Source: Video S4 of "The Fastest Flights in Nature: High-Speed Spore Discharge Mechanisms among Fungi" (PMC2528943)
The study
The authors use ultra-high-speed video cameras on microscopes to film spore discharge in four fungi that grow on animal dung, measure the launches, test models of air drag, and analyse the chemistry of the cell sap.

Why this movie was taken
It is the example recording for Basidiobolus ranarum, a zygomycete from the dung of amphibians and reptiles. Strain Br02, isolated from frog dung, was grown on Czapek-Dox agar in 12 h dark/12 h light. Each spore-bearing stalk (conidiophore) carries a single spore (conidium). No genetic change, drug or fluorescent marker is described; the image is a single greyscale view in a narrow strip, 128 by 16 pixels. It was recorded at 210,000 frames per second, about 4.8 µs between camera frames. The file has 49 frames but only about 26 distinct ones, so some repeat and playback frames should not be counted as time steps. No clock, label or scale bar is visible in the frames supplied, and no scale is given for the movie.

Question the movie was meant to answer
How does the spore leave its stalk, what leaves with it, and how does it move during the recording?

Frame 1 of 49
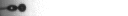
The system is a single *Basidiobolus* conidiophore, a water-filled hypha built as a disposable spore gun. A slender stalk widens into a swollen subconidial bulb, which narrows to a neck bearing one round conidium. In this genus, earlier work holds that solutes in the sap draw in water osmotically, so turgor stretches the elastic bulb wall. The wall is then thought to tear around a weak line near the bulb's base, and it recoils as sap jets backward. The conidium can leave with the upper bulb wall attached, like a small rocket, and the two may separate later. Flight should carry the spore clear of the still air near the dung, but a body this small loses speed quickly to air drag.

Here the apparatus is still intact and apparently loaded. Stalk, elongated bulb, neck and conidium are joined in line, with no gap, tear or escaping sap visible, and the air ahead of the spore is clear. The bright spot within the bulb is probably light focused through its fluid-filled body, so it is not evidence of an opening. The bulb's plump shape fits high turgor, but pressure cannot be read from one frame. The recording will test where the wall breaks, whether bulb wall and sap travel with the conidium, and how fast it moves.

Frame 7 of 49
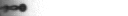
The gun has just fired. The bulb gives way near its base, and the pressure stored in its stretched wall begins turning into motion. The conidiophore holds steady through the preceding images, with no visible swelling or creep. Then, in one step between distinct images (probably about 4.8 µs), the bulb becomes roughly a fifth narrower and a diffuse dark cloud appears around its former junction with the stalk. The cloud is probably sap spraying backward and sideways through the tear, although torn wall could contribute, and the tear itself is not resolved.

The narrowing fits elastic recoil of a wall suddenly relieved of turgor, squeezing sap out of the open rear. The bulb's bright core shifts toward the spore much further than the spore itself moves, as expected if the bulb is drawing forward from its rear. The conidium has advanced only a small fraction of its diameter and is still joined to the collapsing bulb, so the break is behind the bulb rather than at the spore's neck. This supports the rocket-like launch, but how thrust is shared between jet and wall recoil cannot be told here.

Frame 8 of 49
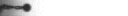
The conidium is now in flight with the bulb as its tail, and the bulb is still emptying. The spore moves forward by about half its diameter, far more than in the previous step, and the bulb's bright core moves almost equally far. Bulb and spore therefore travel as one projectile, with the neck intact, as expected if the wall broke behind the bulb.

The bulb has narrowed by a further third, the largest change in its width so far, so its wall is probably still recoiling and driving sap out of the rear. A thin dark strand links it to the stalk region, where the dark cloud has spread backward and sideways. The strand is most likely the sap jet being drawn out, though torn wall cannot be excluded.

If this is one camera interval and the conidium is around 40 µm wide, typical of the genus, the speed is roughly 4 m/s. Air drag has had little time to act.

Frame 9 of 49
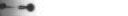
The projectile has broken free of the stalk: the last link behind the bulb parts, leaving clear air between a tapering thread on the stalk side and the rear of the flying bulb. The thread's pointed tip fits a stream of sap stretched until it pinched off, though a strip of torn wall is still possible. Near the stalk, the dark material is now more compact, probably sap gathering there.

The bulb remains attached to the conidium as a short sleeve, two dark walls flanking a bright core that seems to open at the rear. The sleeve is a little over half as wide as the loaded bulb and about a fifth shorter, so the wall has probably recoiled mainly around its girth, and either shortened as well or left its base behind. This strengthens the case for a break near the bulb's base, although the bright core cannot show how much sap is left inside.

The conidium advances by a little under half its diameter, somewhat less than in the previous step, and the bulb narrows no further. Wall recoil and thrust are therefore probably almost spent, with acceleration mostly confined to the first few microseconds. The slightly shorter step is too sudden for air drag; a pull from the strand before it parted is one possible cause, but the difference is well under a camera pixel.

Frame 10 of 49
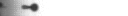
The conidium and its bulb sleeve are now coasting together, while what stayed behind recoils the other way. The spore again advances about half its diameter, and the sleeve keeps pace with its neck intact. A steady step with no link to the stalk suggests that thrust has ended and drag has yet to slow the projectile measurably.

The sleeve's bright core has gone, leaving an evenly dark, rounded tail behind a narrow neck. Probably the torn end has closed in, or leftover sap has been rounded up by surface tension, which can reshape watery bodies this small within a few microseconds. A slight roll or changed light path could also hide the core, so complete emptying is not shown.

On the stalk side, the thread has largely withdrawn and the dark mass has shifted backward. Quick shortening favours a liquid sap thread over torn wall, though elastic wall could also snap back. The backward shift fits reaction to the launch, whether carried by sap, the stalk or both.

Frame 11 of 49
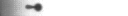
The conidium and its bulb sleeve keep coasting as one body, while the material left behind recoils out of view. The spore again advances about half its diameter and the sleeve's tail moves equally far, with the neck intact and the pair still nearly in line. They are neither separating nor visibly tumbling. For a watery sphere of the assumed 40 µm at about 4 m/s, drag should act over milliseconds, so a loss of well under 1% in one camera interval would be invisible here.

The sleeve remains dark and rounded at the rear, so the loss of its bright core was not a one-frame flicker. This fits a relaxed bulb wall whose torn end has closed in or holds rounded sap, without showing which.

The dark mass on the stalk side has left the field, and no stalk tip remains visible. This continues the backward shift and fits launch reaction, though whether sap, the stalk or both are carrying that momentum is unresolved.

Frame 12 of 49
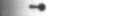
The conidium and its bulb sleeve keep coasting as a single projectile, but the pair has begun to turn slowly. Spore and sleeve tail both advance by about half a spore diameter, as in the preceding steps, so the neck is neither stretching nor parting. The sleeve sits slightly further to one side of the spore's midline: the line joining the two has tilted from nearly straight when they left the stalk to about 3°, gaining close to 1° per step. Probably the whole projectile is pitching, although a sleeve bending at the neck would look the same because the spore is round.

The steady step again fits flight on inertia alone, with thrust over and drag too weak to show over a few microseconds. In other accounts of *Basidiobolus*, the conidium usually sheds the bulb remnant in flight by everting a papilla at its base (PMC13370150). No such separation has begun here, so for now the spore carries the sleeve's extra mass and drag.

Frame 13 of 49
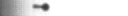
The conidium and its attached bulb sleeve are still coasting as one projectile, with no visible change in how they are joined, while their slow turn continues. Spore and sleeve tail again advance together by about half a spore diameter, so the neck is holding and any loss of speed to drag over one step remains below what this recording can resolve.

The sleeve's sideways drift is tiny in any one step but always in the same direction, bringing the tilt to about 4°. A turn this slow suggests that the launch force acted close to, but not exactly through, the projectile's centre of mass; a sideways tug as the sap strand parted is another possible source. A roll about the long axis could still go unseen.

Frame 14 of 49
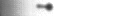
The conidium and its bulb sleeve are still coasting as one projectile, with no new event. Both ends again move forward together by about half a spore diameter, so the neck is not measurably stretching. The sleeve looks slightly paler toward the neck, but this is within blur and does not show that the wall is thinning or separating.

Since its first large step, the spore has covered a little over three diameters at a nearly even pace, probably in about 35 µs if each distinct image is one camera interval. For the assumed 40 µm watery spore at about 4 m/s, air drag would remove only about 1% of its speed over that whole time. The even pace therefore fits drag acting normally but too briefly to detect. The same estimate would let the spore travel about a centimetre before stopping, well beyond this field, so the recording captures the launch but not the flight's end.

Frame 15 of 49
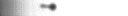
The conidium and its bulb sleeve continue to coast as one projectile, and their slow pitch is now clearer. Both ends again advance by about half a spore diameter, so the cross-wall region at the neck is still carrying the sleeve along without measurable stretch, and drag remains too weak to show over one step.

The sleeve's rear sits further off the spore's midline, and the tilt has reached about 5° after growing in every step since frame 9. At roughly 0.8° per step the pair would turn some 400 to 500 times a second, so it would need about 2 ms for one full turn, similar to the time drag should need to slow the assumed 40 µm spore. This fits a small spin left over from slightly off-centre thrust at launch. The sleeve also looks a little paler than before; a small roll, a drift out of focus or the brightening background could do this, so it does not show sap leaving the sleeve, and no droplet or trail appears behind it.

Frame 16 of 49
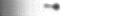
The conidium and its bulb sleeve keep coasting as one projectile, with no new event. Spore and sleeve tail again advance together by about half a spore diameter, so the neck still holds and drag remains undetectable over a single step.

The sleeve has drifted slightly further from the spore's midline, so the tilt, now between 5° and 6°, still grows in the same direction. The slow pitch therefore gains support, and it has not changed the spacing between the two bodies.

The sleeve again looks a little paler than the spore, especially toward the neck. Its length and the spacing between the two bodies hold, and no droplet trails behind, so the paling is better explained by focus, a slight roll or the brighter background than by sap loss or a failing cross-wall. The spore is probably still carrying relaxed bulb wall, with an unknown amount of sap inside.

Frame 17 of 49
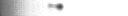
The conidium and its bulb sleeve are still coasting as one projectile, and the join between them holds. Spore and sleeve tail again move forward together by about half a spore diameter, with their spacing unchanged. The cross-wall is therefore not visibly bulging or pushing the sleeve off. The slow pitch continues, taking the tilt to between 6° and 7°, and no slowing can be measured over this one step.

The sleeve has paled a little more while the spore stays about as dark, continuing a trend over several steps. A thin, relaxed wall with little sap should absorb and scatter less light than a spore packed with cytoplasm, so the sleeve would wash out first as the pair enters the overexposed part of the field. A slow roll or focus drift could do the same. With no droplet behind and no shortening, the paling is not evidence that the sleeve is losing sap or detaching.

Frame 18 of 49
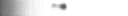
The conidium and its bulb sleeve are still coasting as one projectile, with no separation. Both advance by about half a spore diameter and their centres stay equally far apart. If the cross-wall were bulging and pushing the sleeve off, the sleeve should begin to lag, and it does not.

The neck now looks paler than either body, almost a gap, while the spore's rear looks drawn out toward it. The neck is the narrowest part of the projectile and only a pixel or two wide in the camera image, so thin wall there would be the first part lost against the bright background. The spore's blunter front is also a pixel-scale change, and does not show the cell deforming. A break just starting at the neck cannot be ruled out, but only a widening distance between spore and sleeve in later steps would support it.

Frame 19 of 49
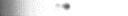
The conidium and its bulb sleeve are still coasting together, and the possible break at the neck gains no support. Both again advance by about half a spore diameter, and the distance between their centres is unchanged, whereas a sleeve pushed off by a bulging cross-wall should begin to fall behind. An unbroken neck too thin to show remains the simplest reading, although a break with almost no push could look the same over so short a time.

The sleeve has faded sharply to a faint spot, and now the conidium is also slightly paler. Fading of both bodies points to the overexposed background rather than sap loss, with the thin-walled sleeve disappearing before the dense spore. The spore's front is rounded again, so its brief bluntness was not deformation. Its rear still tapers toward the sleeve, probably the spore-side part of the neck, though a cross-wall beginning to bulge cannot be excluded.

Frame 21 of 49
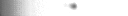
The conidium and its bulb sleeve are still coasting together, and separation still gains no support. Over two further steps, both advance by about half a spore diameter each time and the distance between their centres does not widen. Since its first large step, the spore has covered about six and a half diameters in roughly 65 µs. On the earlier size and speed assumptions, drag would have removed only about 2% of its speed. The steps do look a few per cent shorter than just after release, but the fading outline makes so small a change hard to trust.

The sleeve is now barely visible, but its remnant stays in place behind the spore, and the spore itself has paled. This fits loss of contrast against the overexposed background rather than the sleeve being left behind.

The spore's tapered rear has now persisted over several steps, making it pear-shaped. Conidia in this family are globose with a conical papilla at the base (PMC13370150), so the taper may simply be that papilla or the spore-side neck. A cross-wall bulged outward by the spore's own turgor is also possible. Fading could exaggerate the taper, so its shape alone does not show that the cross-wall is moving.

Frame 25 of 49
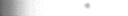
The conidium is still coasting on inertia, but the recording can no longer show whether it carries its bulb sleeve. Over four more steps it advances a little under half a spore diameter each time, bringing the total since its first large step to roughly eight diameters in about 85 µs. These steps are several per cent shorter than those just after the strand parted. Drag on a bare 40 µm sphere should have removed only 2–3% of its speed by now; extra drag on the sleeve or a smaller spore would slow it faster, but the fading outline may account for part of the change.

The sleeve drops below visibility in the first of these images. It was in its usual place when last seen, and the spore gets no detectable forward kick afterward, so a forceful ejection gains no support. A gentle separation could go unseen, because a sleeve left behind would be equally washed out.

The spore's tapered rear lasts several steps, then blunts as the whole cell pales. This fits a thin neck remnant losing contrast, and slightly weakens the idea of a cytoplasm-filled, bulging cross-wall. The spore's smaller outline is likewise probably fading rather than shrinkage.

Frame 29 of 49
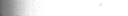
The conidium is still coasting on inertia, and its fading outline now says little about its biology. It advances a little under half a spore diameter in each of four more steps. Since its first large step, that makes nearly ten diameters in roughly 105 µs, with drag expected to have taken only 3–4% of its speed on the earlier assumptions. The steps remain slightly shorter than early in flight, but the outline is now too incomplete to separate slowing from fading.

The spore dwindles from a pale disc to a wedge and then a faint speck. A walled cell could not lose that much water in about 20 µs, and no fragments or sap appear around it, so the loss of contrast against the overexposed background is the better explanation.

The pointed rear returns before fading, so the blunting noted earlier was not lasting and should not count against a bulging cross-wall. Because the front flattens at the same time, the taper is not good evidence for one either. No sleeve is visible, so its fate remains unknown.

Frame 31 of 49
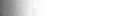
The conidium is still coasting on inertia, but only a trace of it can now be detected. That trace moves forward by a little under half a spore diameter in each of two more steps, bringing the total since the first large step to about ten and a half diameters in roughly 115 µs. On the earlier assumptions, drag should by now have removed about 4% of the spore's speed. This would shorten each step by only a small fraction of a camera pixel, and the faint mark is too irregular to locate that finely.

The last trace is a small slanted streak, probably just the densest part of the spore still visible against the overexposed background. Its slant does not show tumbling, and its small size does not show the cell shrinking or breaking up. With the bulb sleeve still undetectable, the recording cannot show whether it was shed.

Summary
A *Basidiobolus* conidiophore works as a single-use, pressure-driven gun. From other work, osmotic water uptake stretches the subconidial bulb until its wall tears near the base and the contents blast backward (PMC13370150). Here the loaded stalk, bulb and conidium hold still, then fire at frame 7 (time zero; later times assume 4.8 µs per distinct image). The bulb narrows abruptly and a dark cloud, probably sap, bursts out near its junction with the stalk. By frame 8 (about 5 µs) spore and bulb move together. By frame 9 (about 10 µs) the last strand parts, and by frame 10 the material left at the stalk is shifting backward. Nearly all visible acceleration is over by then.

The conidium and bulb sleeve then coast together, a little under half a spore diameter per step, while their axis tilts slowly from about 0.5° (frame 9) to about 7° (frames 18–19). The sleeve fades from view after about 65 µs and the spore is a trace by frame 31 (about 115 µs). Both losses are best explained by the overexposed background. If the spore is 40 µm wide, its speed is about 4 m/s.

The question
The movie answers this partly. It shows clearly that the break lies behind the bulb, and that the conidium leaves with collapsed bulb wall attached (frames 7–10). The two stay together for at least about 65 µs (to frame 21), pitching by less than 1° per step, with no full tumble recorded. Sap expulsion is strongly suggested by the cloud, the strand and the narrowing bulb, but the tear is unresolved and torn wall could contribute to the cloud. The movie cannot divide thrust between sap jet and wall recoil.

Motion is nearly steady after launch. Steps shorten by about 3% between frames 10–15 and 15–20, and by about 8% by frames 20–26. This hints at slowing, somewhat faster than expected for a bare 40 µm sphere, but fading explains part of it. Absolute speed needs a scale, and range, landing and the sleeve's eventual fate are not recorded.

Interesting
1. The bulb loses a little over 40% of its width but only about a fifth of its length (frames 1–10). Its wall may store elastic strain mainly around its circumference, squeezing sap rearward. Confidence is moderate, because the torn end is blurred and some base may stay on the stalk. Higher-resolution filming, wall-fibre imaging and deflating bulbs in graded osmotica would test this.

2. The dark mass at the stalk shifts backward and leaves view as the projectile departs (frames 9–11). The stalk may absorb recoil, or expelled sap may carry it. Confidence is high in the shift, low in its carrier. A wider view with dyed sap would allow a momentum balance.

3. The projectile turns steadily at about 0.7° per step (frames 9–19), roughly 400 turns a second. Slightly off-centre thrust or a tug from the strand could set this spin, which would add drag and could shorten the range. Confidence is high in the tilt, low in its cause; a sleeve bending at the neck is not excluded. Longer, two-angle recordings of many launches would test it.

4. The spore shows a tapered rear while the sleeve is still visible (frames 18–21). This may be just the conical basal papilla known in the family (PMC13370150), or a pressurised cross-wall beginning to bulge, preparing to shed the sleeve. Confidence in bulging is low, because fading distorts the outline and the spacing does not widen. Evenly lit, longer recordings with a wall stain, and spores of altered turgor, would test it.

